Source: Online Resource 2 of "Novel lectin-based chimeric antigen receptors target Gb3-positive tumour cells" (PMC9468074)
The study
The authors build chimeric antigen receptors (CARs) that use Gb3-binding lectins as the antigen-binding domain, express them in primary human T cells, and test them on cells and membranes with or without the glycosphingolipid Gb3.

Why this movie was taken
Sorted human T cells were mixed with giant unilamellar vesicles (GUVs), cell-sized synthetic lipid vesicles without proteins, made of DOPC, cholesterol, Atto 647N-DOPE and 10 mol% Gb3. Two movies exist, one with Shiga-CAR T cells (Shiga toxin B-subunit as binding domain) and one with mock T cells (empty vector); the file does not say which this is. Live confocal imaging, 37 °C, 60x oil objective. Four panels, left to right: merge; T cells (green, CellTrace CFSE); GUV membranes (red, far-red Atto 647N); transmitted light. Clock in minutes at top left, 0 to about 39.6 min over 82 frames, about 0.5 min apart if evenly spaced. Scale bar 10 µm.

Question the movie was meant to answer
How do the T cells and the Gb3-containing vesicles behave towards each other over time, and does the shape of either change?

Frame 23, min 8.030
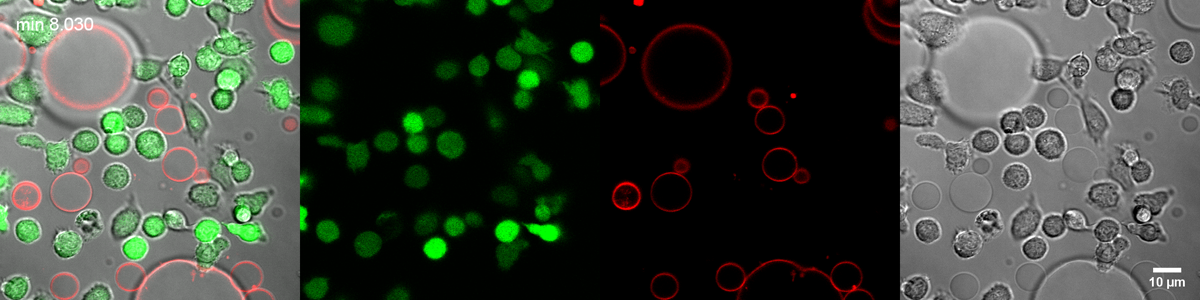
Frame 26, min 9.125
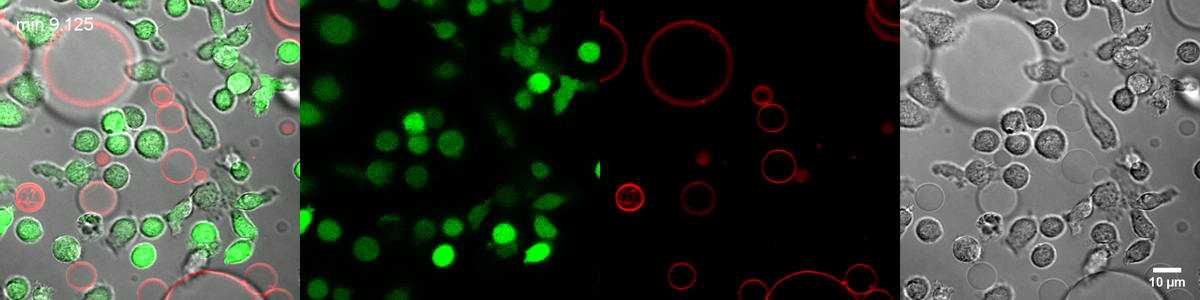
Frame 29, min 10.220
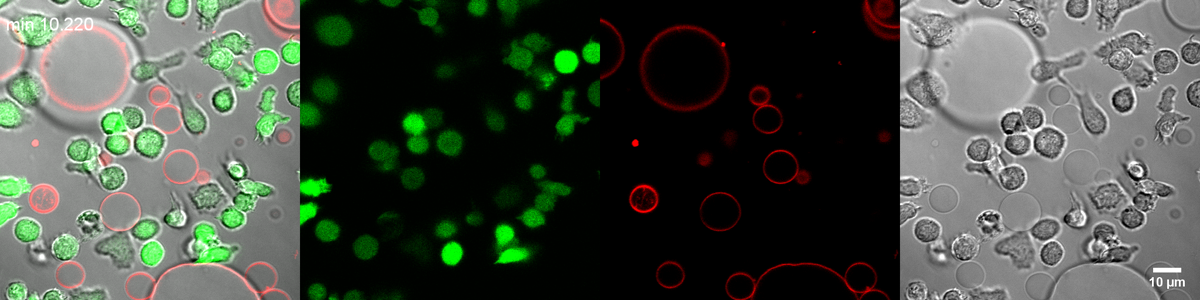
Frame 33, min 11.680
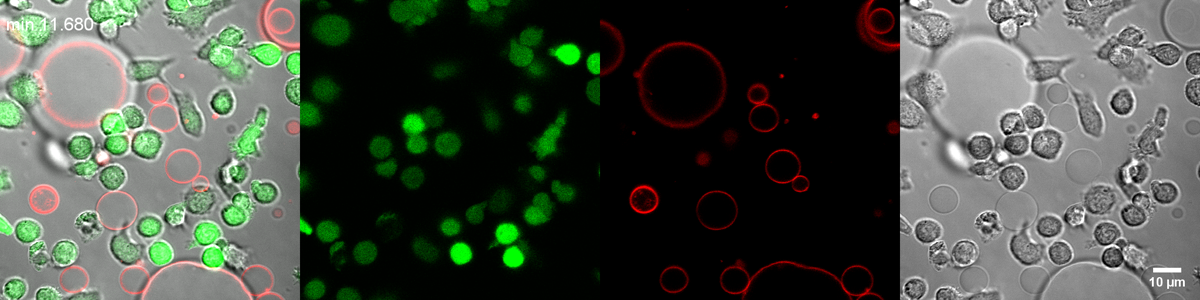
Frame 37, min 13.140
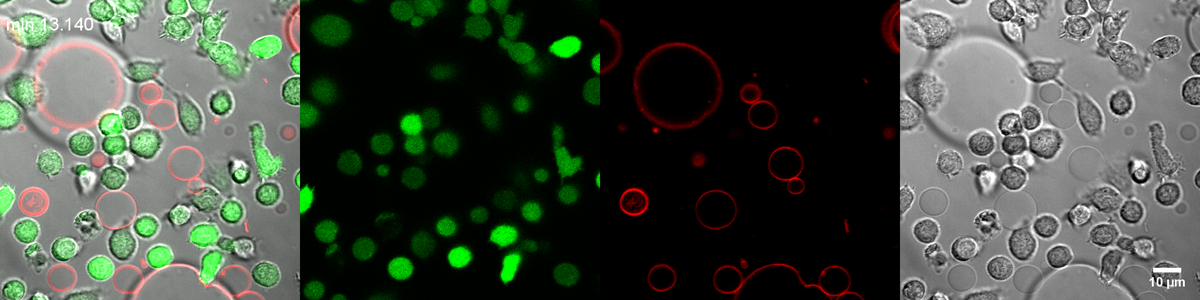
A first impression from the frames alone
A T cell stops changing shape after it docks on the vesicle, resembling a stop signal. Seen: from about frame 21 to 38 this cell is pointed, spindle-shaped or tapered, and its long axis turns from view to view. After docking and deforming the rim it is close to round from about frame 40 to the end (about 15 min). Exceptions are the angular shape at frame 44, small tips, and slight elongation around frame 56. Many cells away from the vesicle keep cycling between round and spread. Established: T cells recognising antigen often stop migrating and round up at the contact. Inference: a lasting loss of polarity at a Gb3-bearing membrane may report receptor engagement better than the dent does, and the notes did not draw out this before/after change. Caution: it is one cell, it touched the rim for some minutes before rounding, and other cells are round without any vesicle.

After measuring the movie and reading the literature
One docked T cell stops and rounds up
One engineered T cell stopped crawling when it touched an artificial vesicle and became round about four minutes later until the film ended, but none of seven other contacts found by tracking repeated this, so its roundness cannot be taken as a sign that its receptor signalled.

The reader described a strongly labelled T cell on the rim of the large lower vesicle that is polarised before docking and round afterwards. For this one cell the pixels bear it out. In frames 21-28 it crawls freely with an axis ratio of 0.39-0.74, at a median 10.8 um/min over frames 21-29. It meets the vesicle at about frames 28-29. Speed falls to 1.9 um/min while it stays angular and pushes a point into the membrane. From frame 39 it is round; in frames 45-82 every frame is scored round, at about 1.2 um/min. Arrest comes with contact and lasting roundness about 3.7 min later. The clock ends at 29.565 min, so the supplied times after frame 70 are 10 min too high.

The proposed meaning, a stop signal from receptor engagement, lacks its decisive tests: no calcium, no Gb3-free vesicles, no mock docking event to follow. The available comparisons do not favour it. Of seven other docking events found by tracking in this movie, none went from polarised to round; not all were checked by eye. Round fraction per track did not differ detectably between contact and non-contact cells (0.51, 6 tracks, versus 0.57, 27 tracks). At least one cell turned round for 8 min with no vesicle contact, and another rounded after leaving a vesicle. Two mock cells sit round on vesicles, which shows that the end state needs no CAR but does not test the transition.

Some measurements lean the other way. The three off-vesicle or partly off-vesicle comparison cells lost roundness within about 11 min, while the docked cell kept it for 15.7. In the Shiga movie, round cells in contact left roundness about half as often (4 of 164 versus 20 of 425 frames at risk), with too few events to judge. A true stop signal therefore remains possible in this cell. Adhesion followed by the preparation's ordinary round state is the simpler account, and part of the angular phase may be mechanical, since the tip lies at the dent and a neighbour is attached until about frame 48.

The paper labels this condition Shiga-CAR. Fig. 5b shows this same cell in its pointed, denting state at about frame 38; Fig. 5c plots contact only. T cell shape and speed are not discussed. Rounding at stable T cell contacts, with calcium, is already published. What is left is one unreported example of a known behaviour, and the note that the published snapshot catches a phase of a few minutes.

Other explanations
A. Receptor-driven stop signal with loss of polarity (about 22%). For: order of contact, arrest, about 4 min of pulling, then stable rounding, resembling stages cited for T cell-APC contact; longer round phase than the 3 comparison cells; lower rate of leaving roundness in contact. Against: n=1, 0 of 7 other docking events repeat it, 2 mock cells show the end state, no signalling readout.
B. Mechanical release (about 10%). The point at frames 35-44 lies in the membrane dent and a dim neighbour is attached until about frame 48; the cell may relax when pulling ends. Against: it was already polarised at frames 21-27, before touching the vesicle.
C. Declining health or photodamage (about 5%). Round and immobile, but no blebbing or loss of CFSE and neighbours stay motile.
D. Segmentation, drift or identity error (under 3%). Followed frame by frame.

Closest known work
Nearest, PMC4549951 (opened at passages): CD4+ T cells on dendritic cells; 52% flatten and remain round during synapse formation, and rounding-flattening goes with sufficient activation, elongated-flattening with low calcium. It cites T cell-B cell contact with a final stage of retraction and rounding. Same: stable contact and a round T cell. Differs: TCR, living APC, calcium measured, many cells. Left as new: only one example on a protein-free Gb3 vesicle with a CAR T cell, cause untested.
PMC6398472 (opened at passages): Jurkat T cells contacting protein-bearing GUVs; protein reorganisation at contacts, no shape time course in the passages read.
Not opened, abstracts only: PMC4011687 (CTL motility from tracking to arrest) and PMC4288473 (single CAR T cell dynamics), a check.
No paper on CAR T cell rounding on a Gb3 vesicle appeared in checks, which search titles and abstracts only.

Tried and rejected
First shape scoring failed its positive control: plainly round, dim mock cells were scored non-round; redone with smoothed outlines. Change-point hits for tracks 0, 71 and 17 are outline errors in cells that look round throughout; track 0 reappears as a false transition in a check and is not used. Pooled contact values are weak: frames are autocorrelated, and red debris or out-of-focus vesicles count as contact. The focal track starts at contact in the tracker, so it is not in a check's docking list; its pre-contact shape comes from a check. The 10-min clock jump is a misreading.

